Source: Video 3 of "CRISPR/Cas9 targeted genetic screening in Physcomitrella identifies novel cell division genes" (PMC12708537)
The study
The authors chose mostly uncharacterised genes, many co-expressed with known mitotic genes, mutated them in Physcomitrium patens, and examined cell division and the location of selected proteins.

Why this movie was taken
To see where two related proteins, CYR1 and CYR2, are in living dividing cells. The cells are caulonemal apical cells of otherwise wild-type moss. CYR1-Citrine and CYR2-Citrine are expressed from a rice actin promoter, not at native levels. Rows: CYR1-Citrine (top), CYR2-Citrine (middle), Citrine alone for comparison (bottom). Columns: microtubules (mCherry-tubulin, magenta), Citrine channel (green), merged. Chloroplast autofluorescence is noted for other movies in the paper and may also appear here. One frame every 2 min, best focal plane of a 5 µm Z-stack (2.5 µm steps); printed clock -4 to 56 min. Time zero is not defined for this movie. The bottom row is black in the last frame. Scale bar 10 µm.

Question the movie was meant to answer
Where are CYR1-Citrine and CYR2-Citrine during cell division, and does this differ from Citrine alone?

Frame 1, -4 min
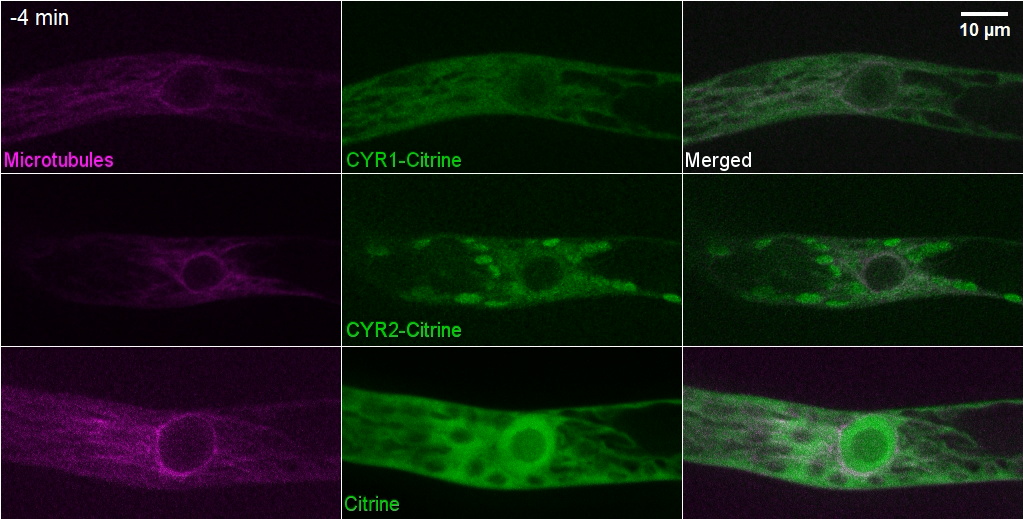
These are caulonemal apical cells, the tip-growing stem cells of moss filaments. Each division leaves a new apical cell and a subapical one. From other work, these cells lack centrosomes and usually divide without a preprophase band. Microtubules gather around the nucleus, form a spindle once the envelope breaks down, and then build the phragmoplast, which guides vesicles to the growing cell plate. The movie asks whether CYR1 or CYR2 joins any of these structures, with free Citrine showing where an untargeted protein goes.

All three cells are still before nuclear envelope breakdown, probably in late G2 or prophase: tubulin rims a round nucleus and runs as strands through the cytoplasm, with no spindle. CYR1-Citrine fills the cytoplasm between vacuoles and is weaker in the nucleus. CYR2-Citrine is faint in the cytoplasm and also largely kept out of the nucleus; the bright oval bodies are probably autofluorescent chloroplasts. Free Citrine instead fills the nucleoplasm, sparing the denser nucleolus, as expected of a protein small enough to cross nuclear pores. The fusions may be too large to enter, exported, or held in the cytoplasm. Neither clearly marks microtubules yet, and overexpression could mask a small bound pool.

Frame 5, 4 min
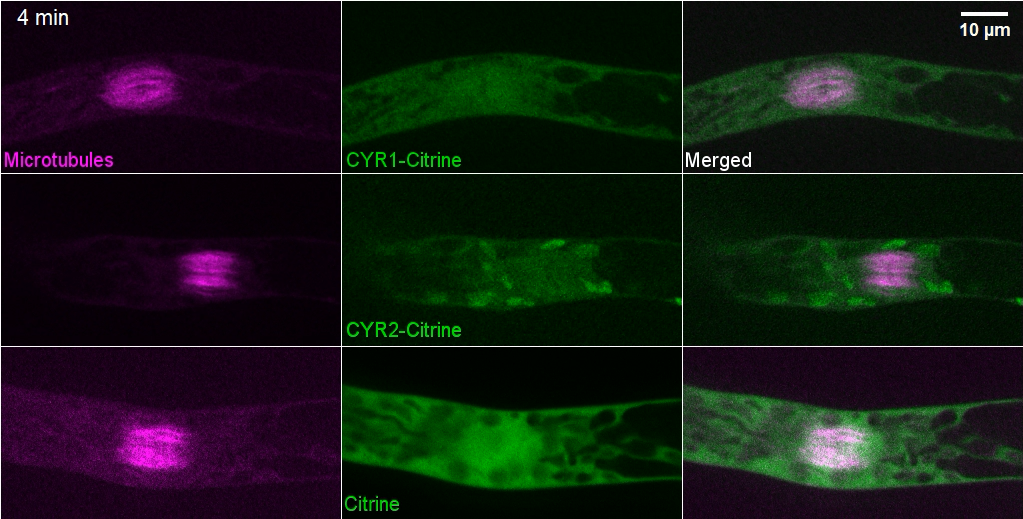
All three cells have broken down their nuclear envelopes and built bipolar spindles. The CYR2 cell goes first: by -2 min tubulin and CYR2-Citrine enter its nuclear space. The CYR1 cell follows by 0 min, and the Citrine cell between 0 and 2 min, after microtubules gathered mostly on the side away from the large vacuole, probably the tip side. Within minutes the cytoplasmic strands fade as tubulin concentrates in thick bundles, probably including kinetochore fibres. The spindle sits about 10 µm tipward of the former nucleus in the CYR1 cell and about 7 µm in the Citrine cell, but stays in place in the CYR2 cell. In other moss work a microtubule cap forms on the apical side of the prophase nucleus (PMC9072379), so spindles may assemble from that side.

CYR1-Citrine now fills the spindle region more strongly than the surrounding cytoplasm, but free Citrine does so to the same degree. This probably reflects cytosol occupying a zone without vacuoles or chloroplasts, rather than microtubule binding. CYR2-Citrine is also diffuse there, with no fibres or poles marked. A thin darker band crosses the middle of the CYR1 spindle, and more faintly the CYR2 spindle; it is probably chromosomes excluding the proteins as they line up at metaphase, though they are unlabelled. The earlier nuclear exclusion therefore depended on an intact envelope.

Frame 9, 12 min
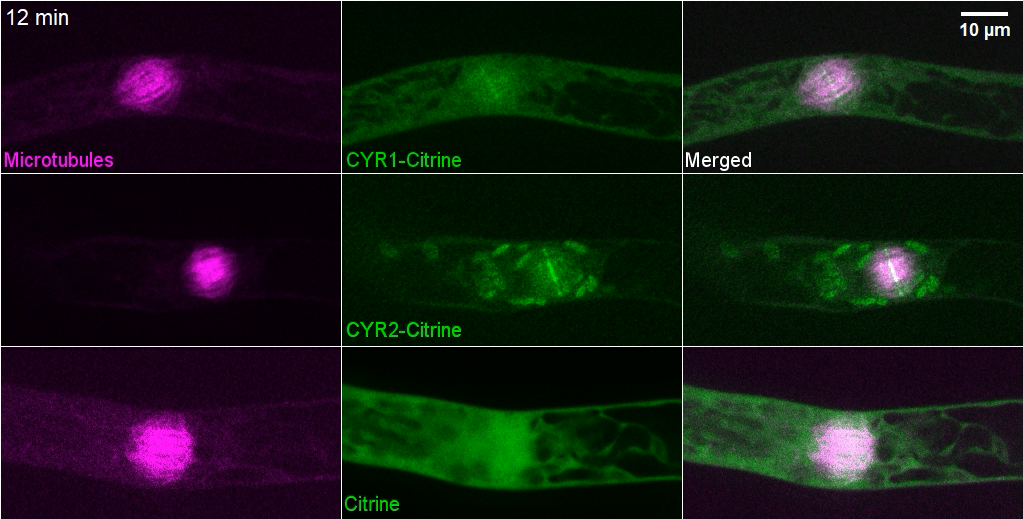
The CYR1 and CYR2 cells have passed from spindle to early phragmoplast, and both proteins now collect at its midplane. By 8 min the dark chromosome band is gone in both cells, the CYR2 spindle has narrowed and the CYR1 spindle has tilted without lengthening much. The arrays then shorten into rounded bodies, CYR2 by 10 min (about 10 to 8 µm) and CYR1 by 12 min (about 15 to 11 µm). Anaphase therefore probably began between 6 and 8 min and finished by about 10–12 min, although the chromosomes are unlabelled.

CYR2-Citrine makes a faint band already at 8 min, a thin line at 10 min and a sharp one at 12 min, confined to about 2 µm either side of the midplane. CYR1-Citrine shows no band at 8 min and a fainter one from 10 min. It also rises by about a third across the rest of the array, more than free Citrine does, so a weaker pool along the microtubules is possible. The midplane site could be antiparallel microtubule overlaps or the first cell-plate vesicles; this resolution cannot separate them. In Arabidopsis the overlap crosslinker MAP65-3 is likewise barely detectable until chromosomes have separated and then concentrates at the midzone (PMC11074315). Such quick recruitment suggests anaphase creates the binding site or releases a mitotic block.

Free Citrine shows no line, so accessible cytosol alone does not explain the bands. Its cell, with a dense rounded array only at 12 min, may lag slightly.

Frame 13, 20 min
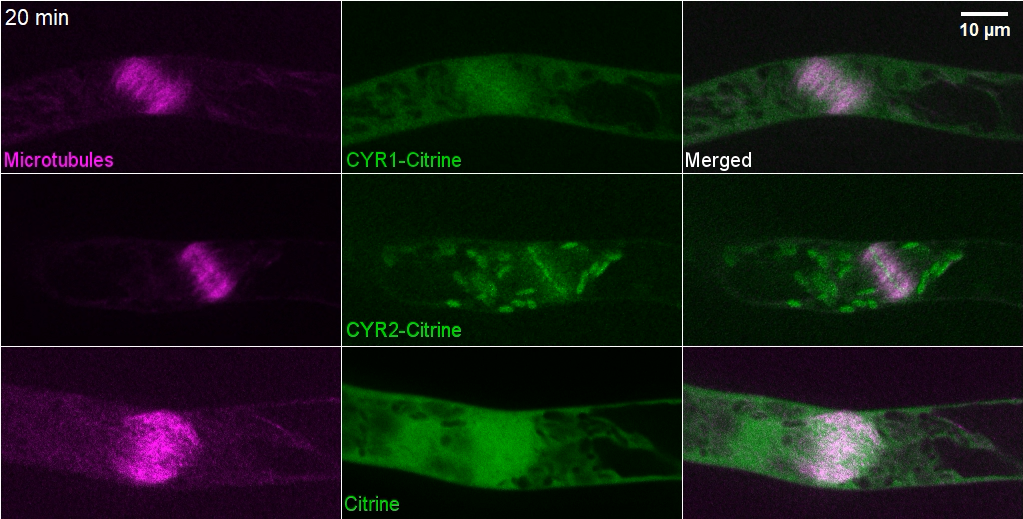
The CYR1 and CYR2 cells are expanding their phragmoplasts outward, which probably widens the cell plate toward the side walls. Each array grows from a compact body about 8–10 µm across to an oblique disc, about 14 µm wide in the CYR1 cell and 12–13 µm in the CYR2 cell, approaching the side walls. Oblique cross walls are usual in caulonemata.

CYR2-Citrine lengthens with the disc and still marks its midplane at 20 min. Its line is dimmer, but so is the CYR2 around it, and it still stands about 60% above the flanking array, so it stays recruited as the disc widens. CYR1-Citrine behaves differently: it peaks as a sharp line at 14 min, then loses about two thirds of its excess by 20 min, almost merging with the cytosol. Bleaching is too slow to explain this, because the cell's total CYR1-Citrine falls by only about 5% from 12 to 20 min. CYR1 therefore appears to favour early phragmoplasts; spreading over a larger plate, or release as overlaps or vesicles mature, could explain the loss. Tubulin still spans the disc, so overlap and plate binding remain unresolved.

Free Citrine still forms no line, although its phragmoplast stays rounded and may be viewed less edge-on, which weakens the comparison. By 18–20 min it also fills a patch tipward of the array, probably a re-forming daughter nucleus importing or admitting Citrine.

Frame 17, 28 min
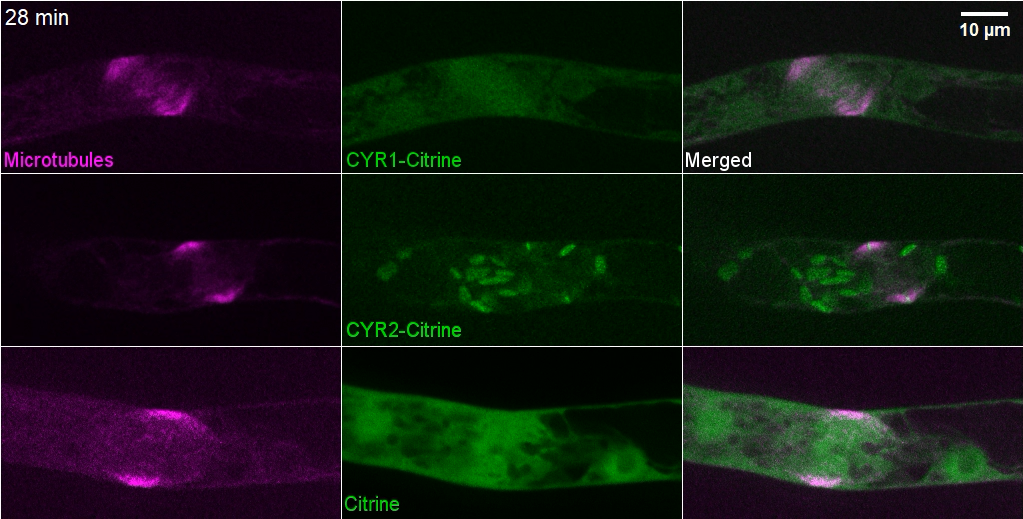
All three phragmoplasts are turning from discs into rings, probably as microtubules depolymerise behind the advancing edge and persist where new vesicles are still being added to the plate. An optical slice through such a ring shows two patches against the side walls. The Citrine and CYR2 cells begin clearing tubulin centrally by about 24 min. The CYR1 cell keeps a fuller disc until 26 min and is still only partly cleared at 28 min.

CYR2-Citrine holds its midplane line until 24 min, then loses it within 2 min as the central microtubules go. Small spots remain inside both marginal tubulin patches. This favours binding to microtubule overlaps or newly arriving plate material over lasting attachment to the maturing plate; Arabidopsis MAP65-3 likewise leaves the interior as the disc becomes a ring (PMC11074315). CYR1-Citrine has lost its line, but at 28 min faint specks begin to show in its marginal patches.

Free Citrine forms no marginal spots. It fills two separating bodies, probably daughter nuclei with restored nuclear import; a darker centre in the rear one is probably the nucleolus. The CYR1 cell also forms rounded bodies on both sides of its phragmoplast, the rear one with a darker core, again probably daughter nuclei. CYR1-Citrine fills them about as brightly as the nearby cytoplasm, unlike the nucleus before mitosis, so the protein is trapped or imported as the envelopes re-form.

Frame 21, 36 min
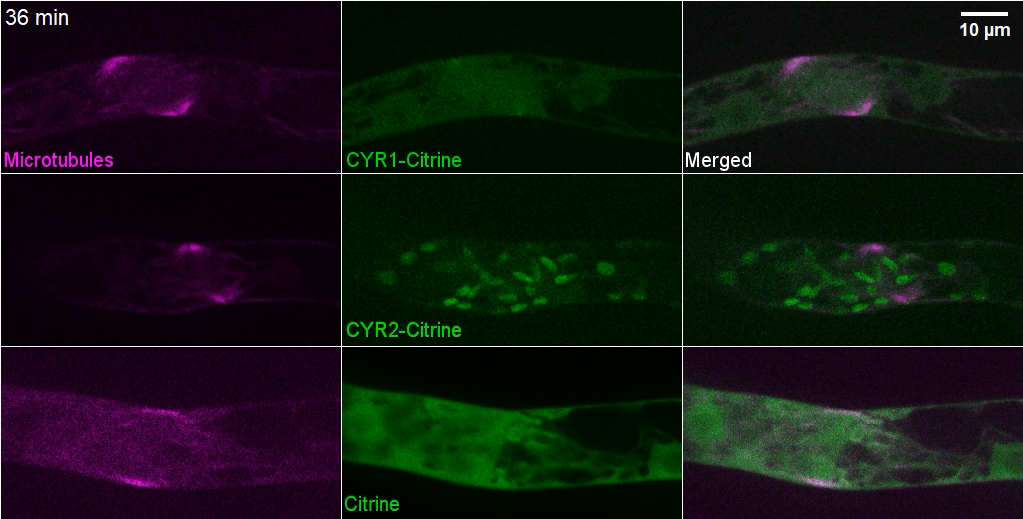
The three cells are finishing cytokinesis and starting to rebuild interphase organisation. The CYR1 cell has cleared most of its central phragmoplast by 32 min, so all three now keep microtubules mainly where the cell plate is meeting the side walls. These patches shrink and dim by 36 min, most clearly in the Citrine cell, consistent with phragmoplast disassembly as the plate attaches. Finer tubulin strands are returning in the CYR1 and CYR2 cells.

CYR2-Citrine keeps a small spot inside each marginal patch until 34 min. By 36 min both spots have nearly gone although most of the marginal tubulin remains, so CYR2 is released before the last microtubules disassemble. CYR1-Citrine now does the reverse: from 30 min a clear speck sits inside each patch and stays at the same place on the side wall. CYR1 therefore follows the same late zone, though later and more weakly above its cytosolic pool. Both fit binding to overlaps or to immature plate, and free Citrine shows no such spots at this stage.

The Citrine cell's rear nucleus moves about 9 µm away from the plate, while the CYR1 cell's rear nucleus has moved only 2–3 µm; chloroplasts spread out in the CYR2 cell. In other moss work, KCH kinesins help position nuclei (PMC8298521).

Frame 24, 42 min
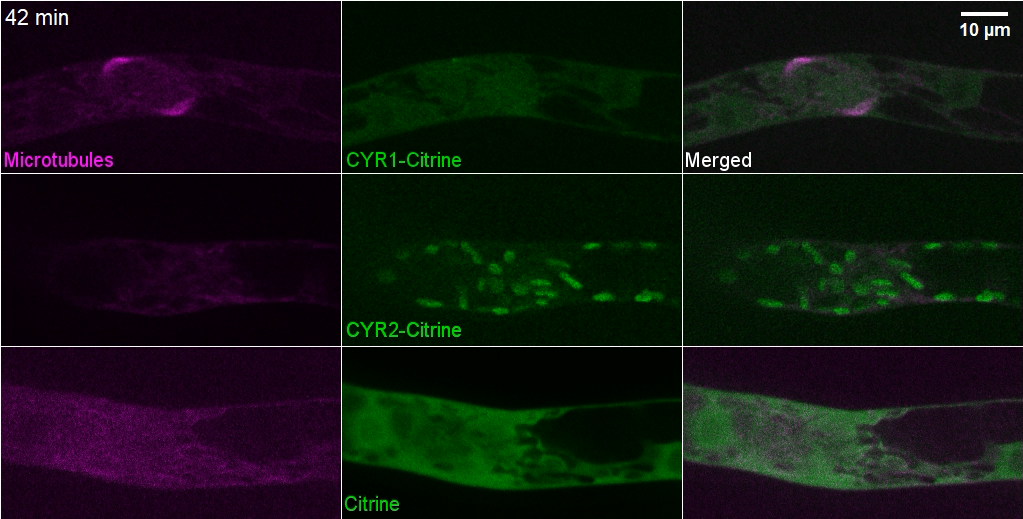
The cells are taking apart their phragmoplasts at different rates. In the Citrine cell the upper marginal patch is gone by 38 min and a trace of the lower one by about 40 min. Those of the CYR2 cell fade through 40 min into a fine interphase-like network by 42 min. Because that network persists while the patches vanish, this is disassembly and not just bleaching. The CYR1 cell still keeps curved patches at both side walls, so its plate edges are probably still being completed. One cell cannot show whether CYR1 overexpression causes the delay.

CYR1-Citrine keeps a distinct speck inside the upper patch. The lower speck fades by 42 min although tubulin is still there, so the protein can leave before the microtubules do. CYR2-Citrine shows no plate signal even at 38 min, when its marginal microtubules remain. Both proteins therefore mark a working phragmoplast edge rather than the finished wall.

The subapical cells are reorganising too: chloroplasts line the side walls behind the CYR2 division site, and in the Citrine cell cytoplasmic strands withdraw as the large vacuole clears up to the division site. The CYR1 cell's rear daughter nucleus, still containing CYR1-Citrine, now moves about 7 µm farther from the plate.

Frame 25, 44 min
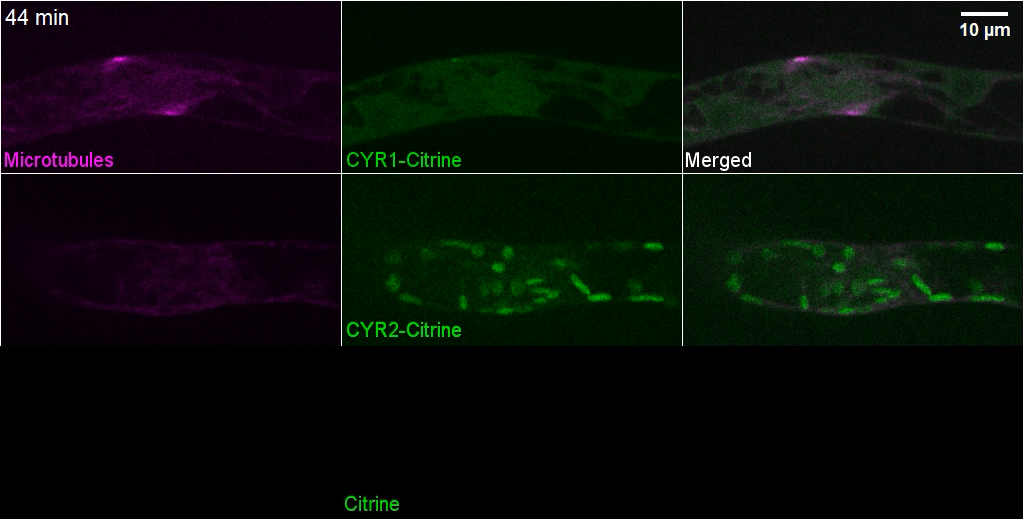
The CYR1 cell is now ending cytokinesis. Its last phragmoplast microtubules, curved along both edges of the division site at 42 min, have shrunk to short patches flattened against the side walls, probably where the plate is fusing with the parental wall. Finer tubulin strands now stand out on both sides and run back past the vacuole, as expected if freed tubulin re-enters interphase arrays, though a slightly different focal plane could also reveal them.

CYR1-Citrine keeps its small speck inside the upper patch, at the same place as before and as sharp as at any earlier time, while the lower edge has little left. This supports retention of CYR1 at a phragmoplast edge that is still closing, while most of the protein stays cytosolic.

The CYR2 cell keeps its interphase-like network and no plate signal. Chloroplasts now outline a clear rounded space near the tip, probably a vacuole or nucleus; movement or focus could explain this.

The free-Citrine recording has ended, so its blank row is not loss of protein. This late CYR1 speck has no control at the same clock time, but free Citrine made no spots when its own phragmoplast was at the margins.

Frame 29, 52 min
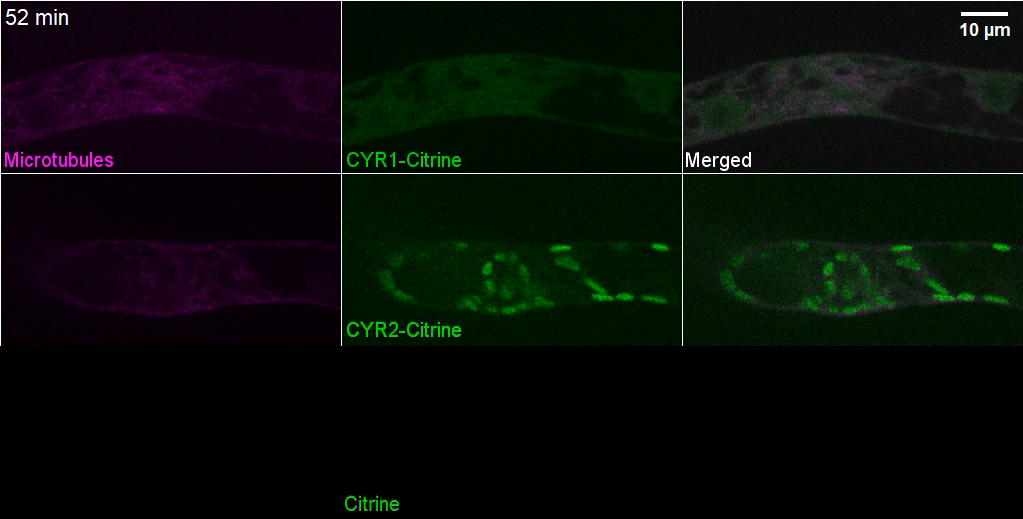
The CYR1 cell finishes cytokinesis, and both fusion cells now look like interphase cells. The CYR1 cell's last phragmoplast microtubules disappear unevenly: the upper patch is weak by 48 min and almost gone by 50, while the lower one is still a thin streak at 50 and only a trace at 52. The oblique plate's two edges therefore probably complete attachment about 2 min apart. A cortical-looking tubulin network now covers the division region.

CYR1-Citrine keeps its upper speck until 48 min and loses it by 50 min, together with the last microtubules at that edge. It is then evenly cytosolic, with no line at the new wall. This supports, without proving, recruitment by phragmoplast microtubules or immature plate material, although a bound pool could be hidden. CYR2-Citrine likewise shows no wall signal, although from 48 min tubulin outlines the oblique division boundary in its cell.

In the CYR2 apical cell, scattered chloroplasts gather by 50–52 min into a ring about 7–8 µm across, possibly around the daughter nucleus, but tubulin shows no clear gap there. The larger clear space nearer the tip is low in tubulin and more likely a vacuole. Cytoskeletal transport probably moves these chloroplasts, though focus may contribute.

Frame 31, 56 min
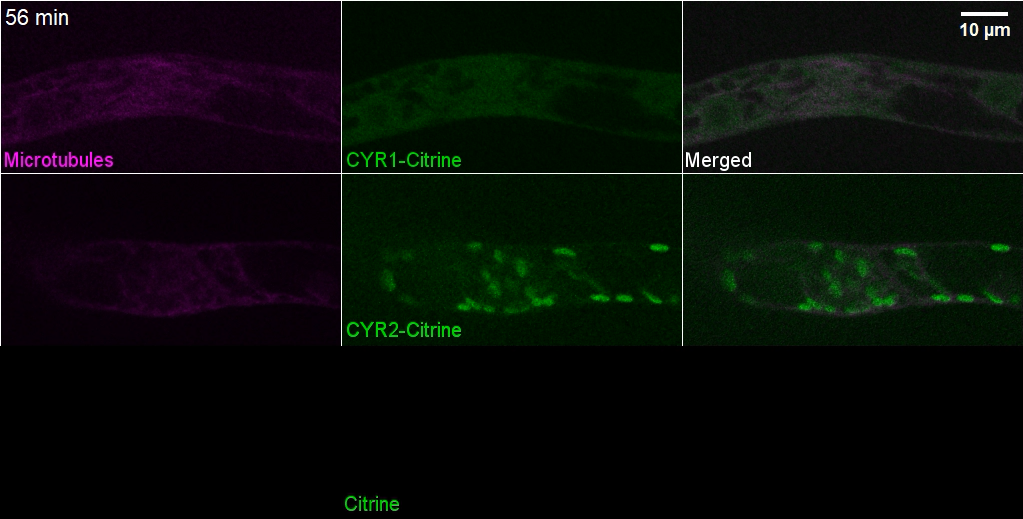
Both fusion cells are settling into interphase, and neither CYR protein returns to the division site. In the CYR1 cell, the last tubulin trace at the lower plate edge merges into the surrounding network by 54 min, while strands along the cell axis persist. CYR1-Citrine stays cytosolic. It also remains in rounded, tubulin-poor bodies with darker cores on either side, probably the daughter nuclei, at about the level of the nearby cytoplasm. The nuclear exclusion seen before division has therefore not been restored.

In the CYR2 cell, the chloroplast ring opens by 54 min and is a loose cluster by 56, so the ring was transient or partly a matter of focus. Tubulin lines the new oblique wall. As chloroplasts leave this wall, a faint line shows there in the CYR2-Citrine channel too, probably thin cytoplasm or out-of-focus chloroplast rather than renewed CYR2 binding.

Overall, both proteins concentrate transiently at the phragmoplast midplane and then at its closing edges, CYR2 more clearly; free Citrine does neither. Antiparallel overlaps and immature plate membrane remain unresolved, and localization alone does not show function.

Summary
Moss caulonemal apical cells divide without centrosomes, building a spindle around the nucleus and then a phragmoplast that guides cell-plate assembly. At -4 min tubulin surrounds intact nuclei. Both CYR fusions are largely excluded from them, whereas free Citrine fills the nucleoplasm. Nuclear envelopes break down between about -2 and 2 min, and spindles are present by 4 min with both fusions diffuse. As anaphase proceeds (probably 6–10 min), CYR2-Citrine forms a midplane band, faint at 8 min and sharp at 12, and CYR1-Citrine a fainter one from 10 min. The phragmoplasts then widen obliquely and clear centrally (about 24–32 min), leaving microtubules at the margins, where the plate probably meets the side walls. The CYR1 line has almost gone by 20 min; the CYR2 line stays well above its surroundings until 24 min and is lost as the centre clears. Both then mark the margins: CYR2 spots last until 34 min, CYR1 specks from about 28–30 min until 48 min at one edge. Phragmoplast microtubules disappear by about 40 min in the Citrine cell, about 42 min in the CYR2 cell and 52–54 min in the CYR1 cell. Interphase-like networks return in the fusion cells, with no clear CYR signal retained at the new wall. CYR1-Citrine also fills the daughter nuclei.

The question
The movie answers partly: clearly for CYR2, less firmly for CYR1. Both fusions are mainly cytoplasmic before division, diffuse during spindle stages, then transiently concentrated at the phragmoplast midplane and later at its closing edges. The 12 min frame shows a sharp CYR2 line and a fainter CYR1 band; CYR1 peaks at 14 min. Free Citrine forms no line or marginal spots, and differs already at -4 min by entering the nucleus. CYR2 leaves the division site by about 36 min and CYR1 by 50 min. Limits are one cell per construct, overexpression, a possibly less edge-on control phragmoplast, and no control at 44 min or later. The exact midplane structure and native localization remain unresolved.

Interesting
First, the CYR1 line fades as the disc expands, while CYR2 lasts until central clearing; at the margins the order reverses, with CYR2 leaving before the microtubules and one CYR1 speck staying almost to the end. They may bind different midplane components or differ in affinity; moderately sure for timing, unsure of cause, given CYR1's strong cytosolic pool. Bleaching is too slow to explain the early CYR1 loss. Endogenous dual tagging with a MAP65 overlap marker and FM4-64 for plate membrane, plus FRAP, would test this.

Second, the spindle at 4 min lies about 10 µm (CYR1) and 7 µm (Citrine) tipward of the nucleus at -4 min, and the arrays are still about 9 and 5 µm tipward at 12 min, but the CYR2 array stays in place. The SpinMi cell in another movie of this study shifts similarly, by about 9 µm, so this is not special to CYR1. Assembly from the apical microtubule cap known in moss prophase (PMC9072379) could explain it; the displacement is clear, its cause is not. Imaging many cells with labelled chromosomes and actin, with mild actin inhibition, would help.

Third, CYR1-Citrine is kept out of the nucleus before division but fills both daughter nuclei to about the level of nearby cytoplasm, and is not excluded again by 56 min. Re-forming envelopes may trap it, with export slow to return, or its nuclear access may change with the cell cycle; fairly sure of the observation, unsure of cause. Longer recording and an export inhibitor would test this.

The CYR1 cell also keeps marginal microtubules longest, but the SpinMi cell still has them at 42 min, so this may be ordinary variation. A CYR1-Citrine overexpression cell in another movie of the study forms a secondary phragmoplast, so an overexpression effect remains possible; comparing closure times across expression levels would be needed.

